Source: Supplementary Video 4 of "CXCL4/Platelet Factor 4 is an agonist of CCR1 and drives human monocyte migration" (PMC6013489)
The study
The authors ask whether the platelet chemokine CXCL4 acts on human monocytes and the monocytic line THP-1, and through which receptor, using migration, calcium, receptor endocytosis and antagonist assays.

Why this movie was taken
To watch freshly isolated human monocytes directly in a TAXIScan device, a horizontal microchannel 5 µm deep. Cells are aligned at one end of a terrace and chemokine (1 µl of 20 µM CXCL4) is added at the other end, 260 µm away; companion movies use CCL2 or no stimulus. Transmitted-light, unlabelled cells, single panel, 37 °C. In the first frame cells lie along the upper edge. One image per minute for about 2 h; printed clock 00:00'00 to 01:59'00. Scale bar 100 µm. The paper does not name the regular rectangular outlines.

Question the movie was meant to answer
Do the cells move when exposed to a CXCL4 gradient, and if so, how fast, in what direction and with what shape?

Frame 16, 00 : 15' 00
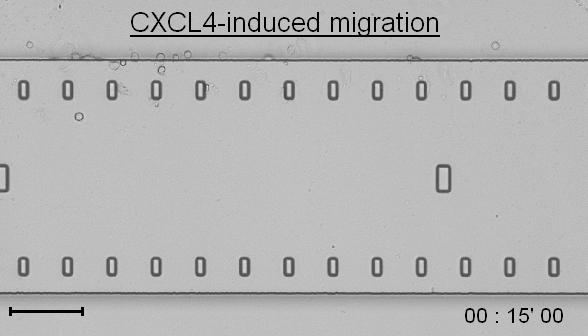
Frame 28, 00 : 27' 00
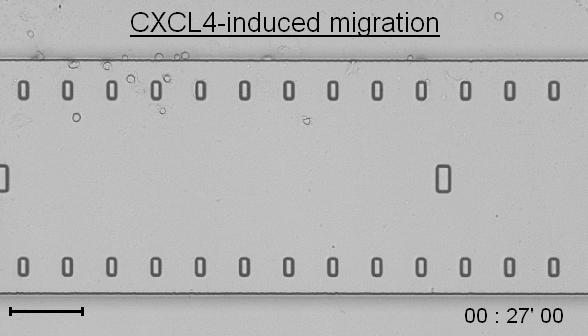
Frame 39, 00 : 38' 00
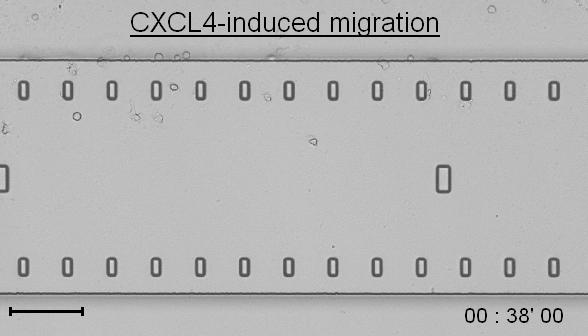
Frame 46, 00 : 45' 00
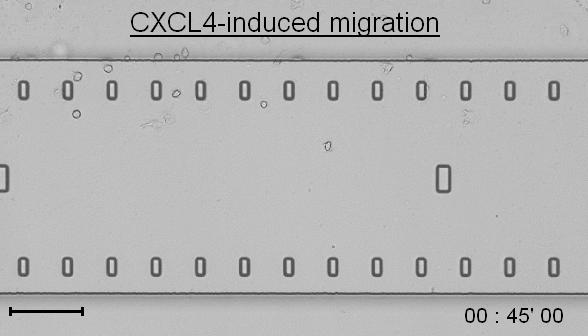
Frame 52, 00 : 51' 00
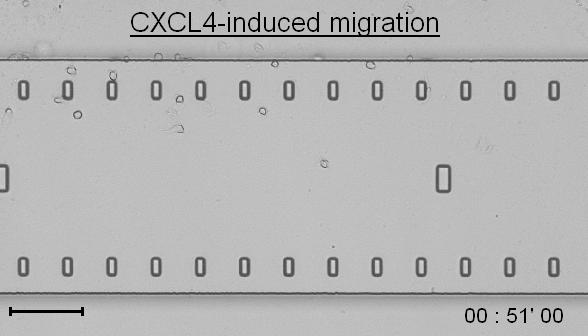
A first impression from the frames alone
Repeated switching between flat pale sheets and compact bodies, each cell on its own clock. Seen: most tracked cells switch within a few minutes between a broad, almost invisible outline and a compact dark body. Neighbours imaged at the same focus do so out of step, which argues against a focus artefact. Inference: this is a cell-intrinsic cycle of sheet formation and resorption or cortical contraction. Travel occurs in both states, so neither is simply the 'moving' or 'resting' phase. With a low roof, flat and compact may mean touching both walls versus one. The background asks about shape, but a cyclic shape is not the stable front-rear form expected of a steered cell.

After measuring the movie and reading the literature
Some crawling monocytes flicker between flat and compact
In 5 of 8 tracked human monocytes crawling in a 5-micrometre gap under CXCL4, the outline changed strongly and irregularly, often within a minute or two, between broad and faint and small and dark, with no rhythm that a one-minute movie could detect.

What could not be tested comes first. The movie gives no cell height, no actin and only one frame per minute, so wall contact, mechanism and any cycle shorter than two minutes are out of reach. A blur control was also ambiguous: compact cells blurred to the pale contrast reach at least the real pale area in 4 of 8 cells, so a larger outline alone does not prove spreading.

What is seen: of eight isolated crawling monocytes (314 cell-minutes), five change strongly between a small dark ring and a broad, faint, ragged outline, with contrast varying 2.4- to 3.2-fold and outline area 1.7- to 2.2-fold. Three change weakly, 1.6- to 1.9-fold and 1.1- to 1.4-fold. The area result depends on the outline rule: two earlier rules showed no such relation or the reverse. Dimming compact cells does not enlarge them in this movie. Pale cells keep fine texture that blurred ones lose, in 8 of 8. The movers do not follow posts or a stationary cell, nor on average one another, although one pair reaches r = 0.62.

The word 'cycle' is not supported. None of eight traces is periodic beyond correlated noise, while the test finds an injected five-minute rhythm in 8 of 8, or 6 of 8 with jitter. One cell shows slow anticorrelation. Dwells of about two minutes lie at the sampling limit. Cells travel at similar speed in both states, and shape change does not usefully predict displacement.

By the same cut, switching is strong in 1 of 3 unstimulated movers, with a second just below, in 0 of 8 CCL2 monocytes and in 0 of 10 THP-1 cells under CXCL4. CXCL4 is thus probably not required, on few cells. The CCL2 contrast rests on one movie per condition, imaged differently. The files for Videos 5 and 6 are identical.

The paper's monocyte figures 8, 9 and 10 and Supplementary Fig 2 show tracks, speed, direction and distance, not shape over time; the text says only that monocytes lack long protrusions. The nearest paper opened describes amoeboid motion as alternating, stochastic expansion and retraction. What remains new is a description in human monocytes in this device. My reading, by inference, is irregular shape fluctuation of individual crawling cells (about 75%), with an optical contribution not excluded (about 15%). Faster imaging with confocal or interference stacks in matched chambers would decide.

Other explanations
(a) Optical: the cell lifts or changes height, so its image changes more than its outline, about 15%. For: blur enlarges the outline to the pale value or beyond in 4 of 8 cells. Against: pale frames keep fine texture; posts and the stationary cell are stable (post sharpness CV 0.09, cell CV 0.10). Gaussian blur is not a full model of defocus of a phase object, so this is not excluded.
(b) True oscillator, about 8%. For: track 25 anticorrelation; track 17 p 0.09. Against: 0 of 8 periodic. Traces are short (27-63 frames), jitter makes the test miss 2 of 8, and a period below 2 min is untested.
(c) Segmentation or compression artefact, about 2%. For: ringing around dark cells; the dimming control fails in other movies (no-stimulus track 44: 236 to 300 um2; CCL2: up to 19%). Against: dimming leaves area nearly unchanged in the main movie.
(d) Specific effect of CXCL4 (not exclusive of the above): against, 1 of 3 unstimulated movers clearly switches and a second nearly does; for, 0 of 8 CCL2 cells. One movie per condition, with different colour, contrast and cell spreading, cannot separate ligand from preparation.

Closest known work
Nearest opened: PMC2864235 (passages): amoeboid motility, immune cells included, described as alternating expansion and retraction with highly stochastic pseudopods. Same: the class of behaviour. Differs: single pseudopods, not whole-cell state in monocytes in a 5 um gap. What is left as new is only the description in human monocytes in this device and the possible CCL2 contrast.
PMC11068741 (opened, passages): confined THP-1 cells, blebs and rear myosin contraction. Differs: VCAM-1 channels; no flat/compact switching in the passages read.
PMC2855346 (opened, passages): THP-1 ruffling, lamellipodia and rapid polarity reversal. Differs: no area time course in the passages read.
PMC3086868 (abstract only): keratocyte shape variability depends on adhesion. Differs: cell type.
PMC2581918 (abstract only): ordered spontaneous shape patterns in Dictyostelium. Differs: organism; no order was detected here.

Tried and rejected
First area measure (blurred noise-threshold outline) gave no consistent link with contrast (r -0.35 to 0.38 in the 8 cells), and the raw thresholded area correlated positively with contrast, opposite to the claim; both are inflated by halos or lose faint edges. They were replaced by a contrast-relative outline with dimming control, so the area result depends on the outline rule. Even that rule shows smaller pale/dark differences in CCL2 cells (1.15-1.41x in 8 of 8), where dimming alone raises area by up to 19%. Period, neighbour synchrony and lag to displacement were tested and not found. Seven searches found no report of this switching in monocytes; the search covers titles and abstracts only.

